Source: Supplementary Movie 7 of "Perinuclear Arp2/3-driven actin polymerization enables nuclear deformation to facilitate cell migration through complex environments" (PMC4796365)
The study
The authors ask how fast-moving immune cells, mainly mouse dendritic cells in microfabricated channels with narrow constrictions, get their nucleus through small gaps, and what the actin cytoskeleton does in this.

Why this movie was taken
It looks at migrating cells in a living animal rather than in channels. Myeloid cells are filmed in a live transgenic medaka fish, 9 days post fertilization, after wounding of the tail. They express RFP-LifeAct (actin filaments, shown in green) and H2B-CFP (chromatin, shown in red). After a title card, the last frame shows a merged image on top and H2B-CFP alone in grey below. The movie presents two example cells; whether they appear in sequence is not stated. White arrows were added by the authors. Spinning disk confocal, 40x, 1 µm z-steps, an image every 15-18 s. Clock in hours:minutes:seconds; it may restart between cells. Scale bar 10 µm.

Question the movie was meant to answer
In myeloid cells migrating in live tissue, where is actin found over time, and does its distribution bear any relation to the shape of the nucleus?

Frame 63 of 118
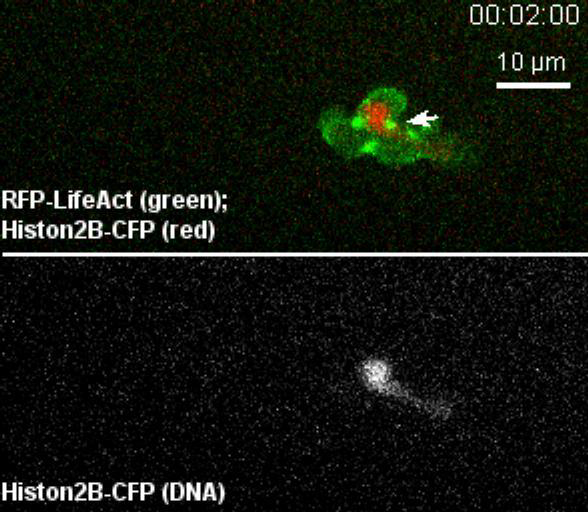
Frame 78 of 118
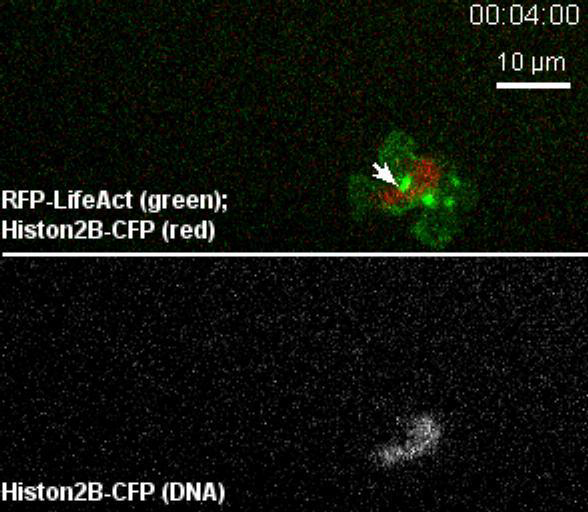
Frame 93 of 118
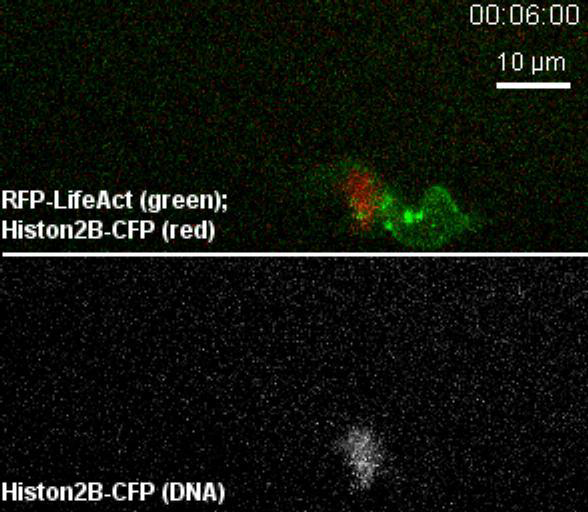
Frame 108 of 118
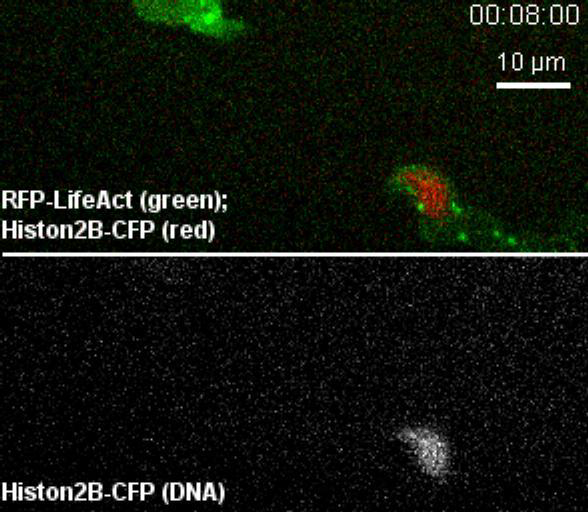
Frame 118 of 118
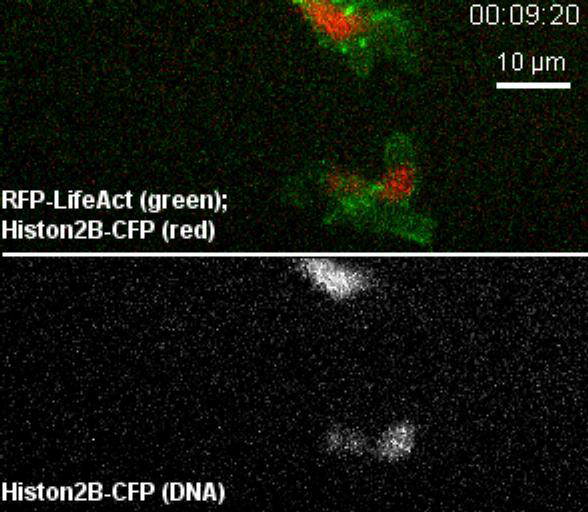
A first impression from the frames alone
One place in the tissue seems to host an actin focus again and again across separate nuclear passages. Frames: in the sampled images a LifeAct focus lies within roughly 2 µm of one spot at about 3:52-4:48, at 5:44-6:32 (then at the neck ahead of the rear lobe, with no nucleus there), and again at 8:48 when the nucleus folds past it. Between these times the nucleus has left, rounded up, reversed and returned. The field does not seem to be re-centred on the cell. Inference: if foci were placed by the nucleus or by internal cell geometry, they would not be expected to return to one tissue address. A recurring address suggests a fixed feature, such as a pore edge, matrix fibre, neighbouring cell or long-lived adhesion, that triggers or folds cortical actin each time the cell meets it. Established: curved or compressed cortex can recruit branched actin in other systems. The match is judged by eye from sampled frames, so chance overlap in a small, crowded area is possible.

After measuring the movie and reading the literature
Actin spots may return to fixed tissue addresses
In one immune cell in a living fish, bright actin spots stayed still while the cell moved past them, and after the cell left and came back once, spots appeared again within about a micrometre of several earlier places, two of them away from the nucleus; what marks those places was not seen.

The tests that would decide this cannot be run here: only one cell returns, it returns once, and nothing outside the cell is labelled. One test that was run also came out against a simple reading. Matching focus positions in cell-centred coordinates works as well as matching in tissue coordinates (8 v 6 of 9 late foci within 1.5 µm), because the cell comes back to nearly the same place. Random points in the footprint give only p=0.06-0.07 for match counts.

What is firm is that the foci hold still. Their median step is 0.27 µm, against 0.93 µm for the cell centroid. Images three frames apart correlate 0.54 in tissue coordinates but only 0.07 in cell or nucleus coordinates. So while present, foci belong to the surroundings and not to the cell's internal layout.

The return is likely but less firm. After the cell leaves, green is near background at sites D, E and F; when it comes back, 4 of 9 late foci lie within 1 µm of an earlier one, and 6 of 9 within 1.5 µm. Images from the two visits agree best near zero shift (0.44, 0 of 52 distant windows as high), while cell-centred images repeat less well (0.35). Old sites carry a focus in 51% of revisit frames against 22% for shifted copies, p=0.015 with no drift correction. Tissue lag correlation falls to 0.14 and recovers to 0.32, but only if shifts up to 0.9 µm are allowed; with none it reaches just 0.15. Three of nine former sites mostly stayed dark.

The nucleus is not needed at every site: E and F lie a median 3-7.5 µm from it on both visits. In cell 1, two foci stay put as the nucleus passes between them. In one cell each of Movies 3 and 6, the brightest actin mostly stays at the narrow place; neither shows a return. Local squeezing or indentation, an adhesive spot, and edge-on cortex around a column all remain possible.

The paper reads the medaka foci as actin at deformed nuclei (Fig. 3e,f). Its Supp Fig 8C already shows actin rising in the same built constriction on five trials by one cell. The nearest outside work finds substrate-fixed WASP puncta in cultured neutrophil-like cells. What is left as new is the probable return to several addresses in live tissue, in one cell. Labelled epithelium, a membrane marker and several cells crossing the same spots would test it.

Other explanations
(a) Repeated cell geometry: the cell came back to nearly the same place and shape, so foci placed by cell layout would land nearby. About 0.2. For: 8 of 9 point matches within 1.5 µm in cell coordinates and a repeat peak of 0.35. Against: in cell coordinates frame-to-frame correlation is only 0.07 at lag 3, v 0.54 in tissue.
(b) Anchored adhesion or podosome at a ligand-rich spot or left footprint: about 0.3, compatible with a fixed address. For: stationary WASP puncta need integrin engagement. Against: perinuclear actin forms in non-adhesive channels, a different setting. Not excluded.
(c) Projection brightening where cortex is seen edge-on around a column: about 0.25, compatible with a fixed address; not testable without a membrane marker.
(d) Chance: about 0.1. Random-point test is weak (p=0.06-0.07); image, shift and revisit tests argue against.
(e) Nucleus alone: about 0.05. Nucleus-frame images do not repeat (0.20; 12 of 52 far windows as high) and E, F lie away from it.
(f) Re-centring, fixed pattern or splicing: about 0.03.
Rivals b and c overlap with the best explanation, so figures do not sum to 1.

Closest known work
Nearest: PMC8719638 (opened): WASP puncta in neutrophil-like cells stay fixed relative to the coverslip while the cell moves, form at beads, ridges and collagen fibres, and recruit Arp2/3. Left as new: several foci appearing again near old addresses after one leukocyte leaves and returns in live tissue (n=1 cell).
PMC4796365 (opened, source): actin rises again in one built constriction on five trials, Supp Fig 8C; in vitro, drug-treated.
PMC12889812 (opened, 2026 preprint): zebrafish neutrophil central actin when passing closed epithelial junctions; no return test in the passages read.
PMC12307229 (opened): compression triggers central actin in leukocytes; no return test in the passages read.
PMC4197085 (opened): same medaka line, front-rear F-actin oscillations; fixed foci not described in the passages returned.
PMC8257581 (opened): cells leave footprints that guide later paths; supports rival b only.

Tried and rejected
Random-footprint null: not significant for counts. Point matching in cell and nucleus coordinates: cell matches as well as tissue, so point matching is dropped as proof of a tissue address. Drift from track slopes: inconsistent. Second leukocyte at the top of frames 99-118: foci listed, but shared sites with cell 2 could not be judged. Cell 1 is shown as a separate sequence and scale, so shared sites are not testable. Background registration not possible: no labelled tissue.

